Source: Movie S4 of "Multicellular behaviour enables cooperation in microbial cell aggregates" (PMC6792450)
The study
The authors combine an agent-based model with experiments on two alginate-degrading strains of the marine bacterium Vibrio splendidus, 12B01 and 13B01, which differ in how much alginate lyase they release. They ask how aggregate size, packing and cell behaviour relate to growth on a polymer that must be digested outside the cell.

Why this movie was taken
It is one of the live recordings of aggregate structure, and shows a large aggregate of 12B01, the weaker enzyme releaser. Cells were grown in shaken flasks at 25°C in minimal medium with about 0.075% low-viscosity alginate, then subsampled into 96-well plates and stained with SYTO9, a green DNA dye that labels the cells. Single panel, fluorescence only, apparently one optical section. The film plays at twice real time; the frame interval, the age of the culture and the scale are not given for this movie, and no clock or scale bar is visible.

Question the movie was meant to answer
How are cells arranged in different parts of a large 12B01 aggregate, and does their position or behaviour change during the recording?

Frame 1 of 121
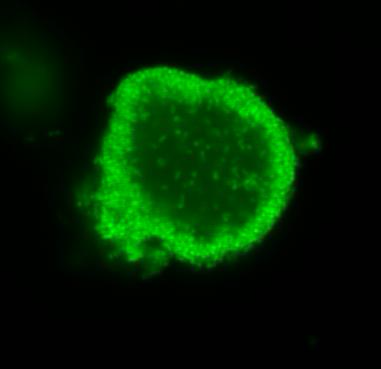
This is a community of *Vibrio splendidus* 12B01 feeding on alginate, a polymer too large to take up whole. Cells release alginate lyases that cut the chains into short oligomers, which any nearby cell can import. Because 12B01 releases little enzyme, crowding probably helps its cells capture products that would otherwise diffuse away, but in a large group the inner cells may run short of substrate or oxygen behind their neighbours.

Here the aggregate is already organised into two compartments. SYTO9-stained cells pack into a continuous shell many cells deep, thickest on one flank where the surface is ragged and lobed, and enclose a wide core where cells appear as separate specks, with one loose cluster near the shell. Poor dye penetration or light loss could dim the core, but individually resolved cells spaced apart there suggest truly low density. The haze between them may be out-of-focus cells above and below, or stained extracellular DNA. Small clumps and a few single cells lie outside, possibly shed or about to join.

One frame cannot show whether core cells swim, drift or sit trapped in matrix. The recording tests that, asking whether shell cells hold position while core cells move.

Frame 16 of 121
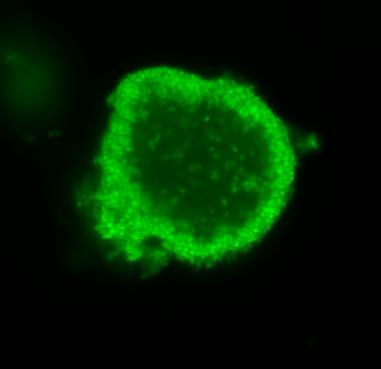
The core of this aggregate is a fluid-like space in which cells wander, while the shell holds its cells in place. Core cells can be followed from frame to frame: they shift by about half a cell length each time, turn as they go, and sometimes enter or leave the optical section, so within about ten frames their pattern is almost wholly rearranged. The shell keeps its contour, its lobes, the gap at its ragged flank and even its fine texture, so drift of the whole aggregate cannot explain this. It also argues against most core cells being trapped in matrix, the possibility left open earlier.

The core cells show no shared direction, which makes bulk flow unlikely, and a cell's next step bears no relation to its last, as in a random walk. Brownian motion is the simplest cause. Vibrios typically carry polar flagella, so swimmers that turn within each frame interval, or a few fast ones lost between frames, remain possible without a scale or frame interval. The loose cluster beside the shell stays put, so some inner cells are probably bound to it or to each other. The shell shows no visible opening.

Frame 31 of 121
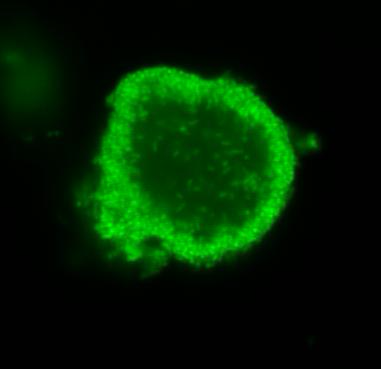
The aggregate keeps working as a two-state system, but the inner wall can briefly hold a core cell. Shell cells stay locked together and core cells keep wandering, with about as many in view as before, so there is no sign of net release or build-up. Beside the thick flank, one bright free cell drifts up to the inner wall and, over the last few frames, lies pressed against it. It has probably stuck lightly to matrix or to cells there, though it could simply be resting against a crowded surface.

Many core cells look like short streaks pointing in different directions. A neighbour of the docking cell keeps its length while it moves slowly along the wall, so such streaks are mostly rod-shaped bodies and are not evidence of fast swimming. Free cells remain sparser beside the lower thick flank than near the loose cluster. That unevenness persists despite the mixing, so local matrix or uneven supply of oligomers and oxygen may influence where cells spend time, though this is a guess from one section.

The cluster and the small clump outside stay in place, probably tethered by matrix, and the shell remains closed in this plane.

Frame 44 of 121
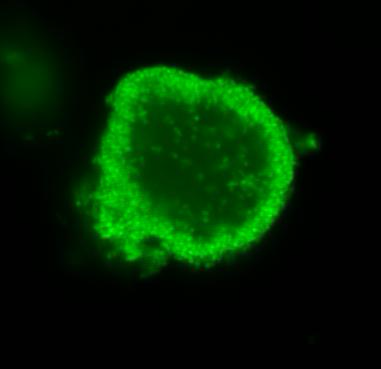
The aggregate keeps its division between a locked shell and a mobile core, while one core cell stays attached to the inner wall. Shell cells hold the same lobes, thickness and gap. Free core cells wander in similar total numbers and with no shared heading, but they have become somewhat sparser in the middle of the cavity.

The cell that came to rest at the thick flank now lines up end to end with a rod rooted in the wall, and the pair looks like one long streak pointing into the cavity. It keeps its base for several frames, then its free end shortens and bends. The streak is therefore probably two cells joined at the wall, not a swimmer crossing the plane. A third rod hovers just off its tip, turning as it goes, so cells do reach the edge of this sparse region.

The loose cluster looks like a flexible tether rather than a rigid clump: it stays beside the shell, but its edge facing the core changes outline as specks appear and shift there. Cells are probably wobbling on sticky matrix or briefly attaching and leaving, though passing cells could look the same.

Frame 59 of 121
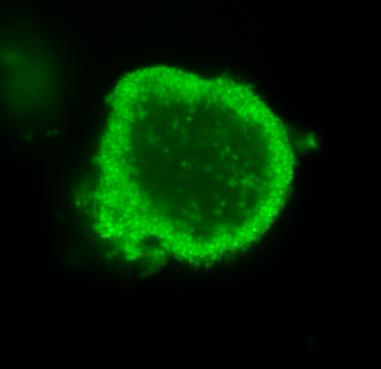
The aggregate keeps its organisation, but one core cell that had rested at the inner wall now comes away. At the thick flank, the cell at the tip of a short wall projection separates from it and wanders about two cell lengths into the cavity, where it mixes with free cells. If it is the cell that docked earlier, wall contact is weak and reversible; another cell passing through the same spot can't be ruled out.

Elsewhere the shell keeps the same contour, lobes and gap while free core cells wander in similar numbers and without a shared heading. At twice real time, the film probably covers far less than one division, so the shell's stillness shows that its cells are held against short-term movement, not that they never leave or that growth has stopped.

Elongated streaks appear in the core, but they don't behave like fast swimmers. An oblique one is a loose line of neighbouring cells that re-forms over several frames, and a later one lying across the middle has a compact cell at the same place just before and after it, as expected of a rod tilting.

The tethered cluster keeps its branched position beside the shell, and the region inside the lower thick flank stays sparse.

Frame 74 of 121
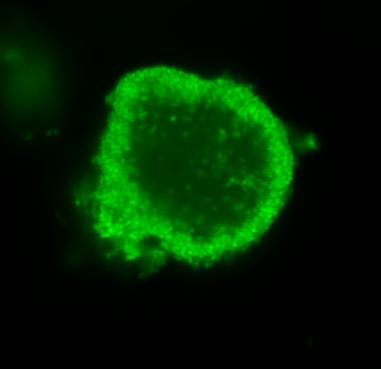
The aggregate is still a locked shell around a mobile core, but the core's free cells are unevenly spread. Single cells keep wandering by short steps, yet near the end of this interval they gather in a loose, changing band running from the tethered cluster up toward the shell on the side away from the thick flank, while the middle of the core and the lower thick-flank side stay sparse. Cells in the band do not hold position the way the cluster's do, so it is probably a place cells pass through or briefly stick to, perhaps thin matrix strands extending from the cluster. Chance grouping, or attraction to local oligomers or oxygen, could look the same.

The cluster keeps its branched shape and position while its brightest points shift, which supports flexible tethering with cells wobbling or briefly attaching. Shell lobes and gap are unchanged. The thin middle is not new: it has held about a third fewer cells since early in the film, while the total in the section has hardly changed, so cells have shifted within the cavity or through the optical section and have not visibly left.

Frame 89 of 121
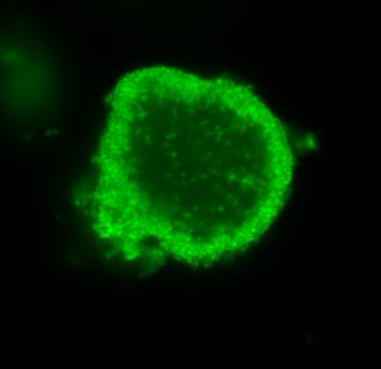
Free cells now occupy the core more evenly, because the thin middle, which had lasted through the centre of the film, fills again. Cells once more lie across the middle of the cavity while the shell's lobes and gap hold still. The total in the section rises only slightly, so the core cells seem to redistribute slowly by wandering within the cavity and through the optical section, without loss or gain of a population.

The loose band I proposed near the tethered cluster has not lasted as a distinct track. Specks there scatter and regroup, which favours chance grouping over matrix strands that cells repeatedly stick to. The cluster itself keeps its place and branched form as its bright points shift, so a small bound population still coexists with the mobile one.

The core beside the lower part of the thick flank remains comparatively sparse, for reasons this section cannot reveal. No cell visibly crosses the shell. The free cells' short steps still favour no direction, and random walking driven by Brownian motion explains them without swimming.

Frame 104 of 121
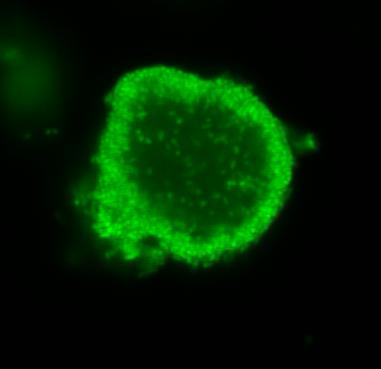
The core cells keep mixing inside a shell that holds its lobes and gap, so the two-state organisation persists. Several elongated streaks appear near the inner wall on the side away from the thick flank, and others later in the upper core, but then most free cells look like compact specks. Rods tilting relative to the section, or cells lying side by side, would produce this, and the cells' steps remain short and undirected, so the streaks do not establish swimming.

The tethered cluster stays anchored at its base, though its branches change outline more than before, while cells around it change places. The core beside the lower thick flank remains sparse. In some *Pseudomonas aeruginosa* microcolonies, the matrix is lost from the centre, with cell death and free DNA there, and swimming cells appear in that cavity before dispersal while the wall stays immobile (PMC2654510). A similar sequence could have formed this cavity, but the recording shows neither its formation nor any cell escaping through the shell, and the cavity does not widen.

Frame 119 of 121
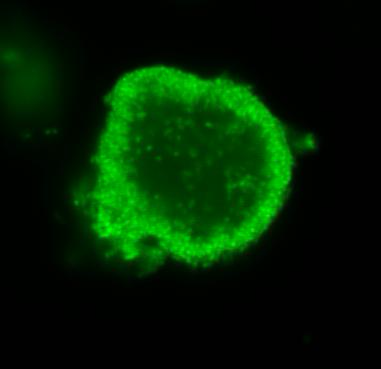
The aggregate nears the end of the recording as it began, a locked shell around a mobile core, but not every core cell is equally mobile. Of two bright specks near the upper inner wall, on the thick-flank side, the one nearest the wall stays within about half a cell length for some ten frames, so it is probably lightly held there. The other, a little further into the cavity, lingers in the same neighbourhood but takes steps as large as those of other free cells, so it needs no tether.

The tethered cluster's core-facing edge changes from compact points to a fainter strand angled along the cavity, while its base stays put, consistent with cells swinging on flexible matrix or briefly attaching. The lower core has fewer sharp specks for a while, within earlier fluctuations.

Position thus goes with behaviour: shell cells are fixed, core cells mostly mobile, with a few bound at the wall or in the cluster. The free cells' steps are still short and random in direction, so Brownian motion is sufficient and swimming is not shown. Feeding benefits and passage through the shell were not observed.

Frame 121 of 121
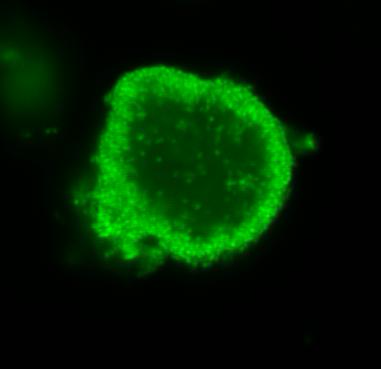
Over these last neighbouring moments the system does not change: many core cells shift only short distances in different directions, while the shell stays locked. Near the upper inner wall by the thick flank, the bright cell closest to the wall hardly moves, whereas others in the upper and middle core have a plausible match about half a cell length away. Others appear or vanish, probably by crossing the optical section. The cluster's branches shift again around a fixed base, as expected of flexible tethering.

Short, irregular steps like these fit Brownian jiggling. Swimmers that turn very often could look the same, and without a scale or frame interval the two can't be separated.

The answer to the movie's question remains that position goes with behaviour: shell cells are packed and held, while core cells are sparse and mostly mobile. How the cavity formed, and whether it improves access to alginate products, stay open.

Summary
*Vibrio splendidus* 12B01 digests alginate outside the cell, so released oligomers can feed neighbours as well as the enzyme producer. Crowding probably helps this weak enzyme releaser capture them; low-secreting marine vibrios do aggregate more strongly than high secretors (PMC10119383).

The recording gives no clock, so I can place events only by frame. At frame 1 the aggregate already had two compartments: a shell of tightly packed cells many layers deep, thickest on one ragged flank, around a core of sparse single cells. Through frame 121 the shell kept its lobes, thickness, gap and fine texture, apart from slight drift of the whole aggregate, so its cells are held together, probably by matrix. Core cells moved about half a cell length per frame in random directions, so their pattern was almost wholly rearranged within about ten frames. Their number in the section showed no lasting gain or loss, but the middle held about a third fewer cells from about frame 31 to frame 80 and then refilled. One cell came to rest at the inner wall around frame 29, and a cell left that spot around frame 46. One inner cluster stayed beside the shell while its branches shifted. I saw no cell cross the shell, and growth or feeding was not measurable.

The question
The movie answers this partly. Arrangement is clear: frames 1, 31, 74, 104 and 121 all show a packed shell around a loosely populated core. Behaviour also follows position: shell cells hold still, while most core cells wander, and a few are bound (the cluster throughout, wall-held cells around frames 29–45 and 111–121). The two compartments themselves did not change, and the cavity did not widen.

The core cells' movement looks like a random walk: displacement spreads steadily with time and a cell's next step does not follow its last. Brownian motion is sufficient. Swimmers that turn within a frame interval, or a few fast ones lost between frames, cannot be excluded without a scale or interval. The authors present this movie as hollowing and dispersal; it shows the hollow state, but neither its formation nor cells leaving. Any nutritional benefit was not shown either.

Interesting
1. The shell may confine core cells. Mobile cells are common inside, while the few single cells outside in this section stay still, and none was seen escaping. In the paper's movie of a solid 12B01 aggregate, too, the outer layers hold still while the interior reshuffles, so a loose interior may precede hollowing. Confidence is moderate, because one section could miss openings. In a related vibrio, alginate breakdown products make cells motile and disperse larger groups more (PMC11493405), so a switch to swimming may still be to come. Fast three-dimensional imaging, or gentle rupture with a micropipette, would show whether core cells are retained and then disperse. A non-flagellated mutant would separate swimming from Brownian motion.

2. The inner wall and the branched cluster seem to hold cells weakly. A free cell docked at the wall and a cell came away some 17 frames later, and the cluster stays anchored while its outline shifts. The cluster could be a remnant of a once denser interior, or the edge of a shell fold from another plane. I am confident that it persists, moderately so that the docked and departing cell are the same, and not of the cluster's origin. Matrix stains, optical stacks and imaging from early aggregation would help.

3. The core beside the lower thick flank stays sparse throughout despite mixing elsewhere. Cell-poor matrix, or lower oxygen or oligomer supply behind the thicker shell, could explain it. I am confident of the pattern, not of the cause. Tracer beads would test for a physical barrier, and oxygen sensors for a gradient.

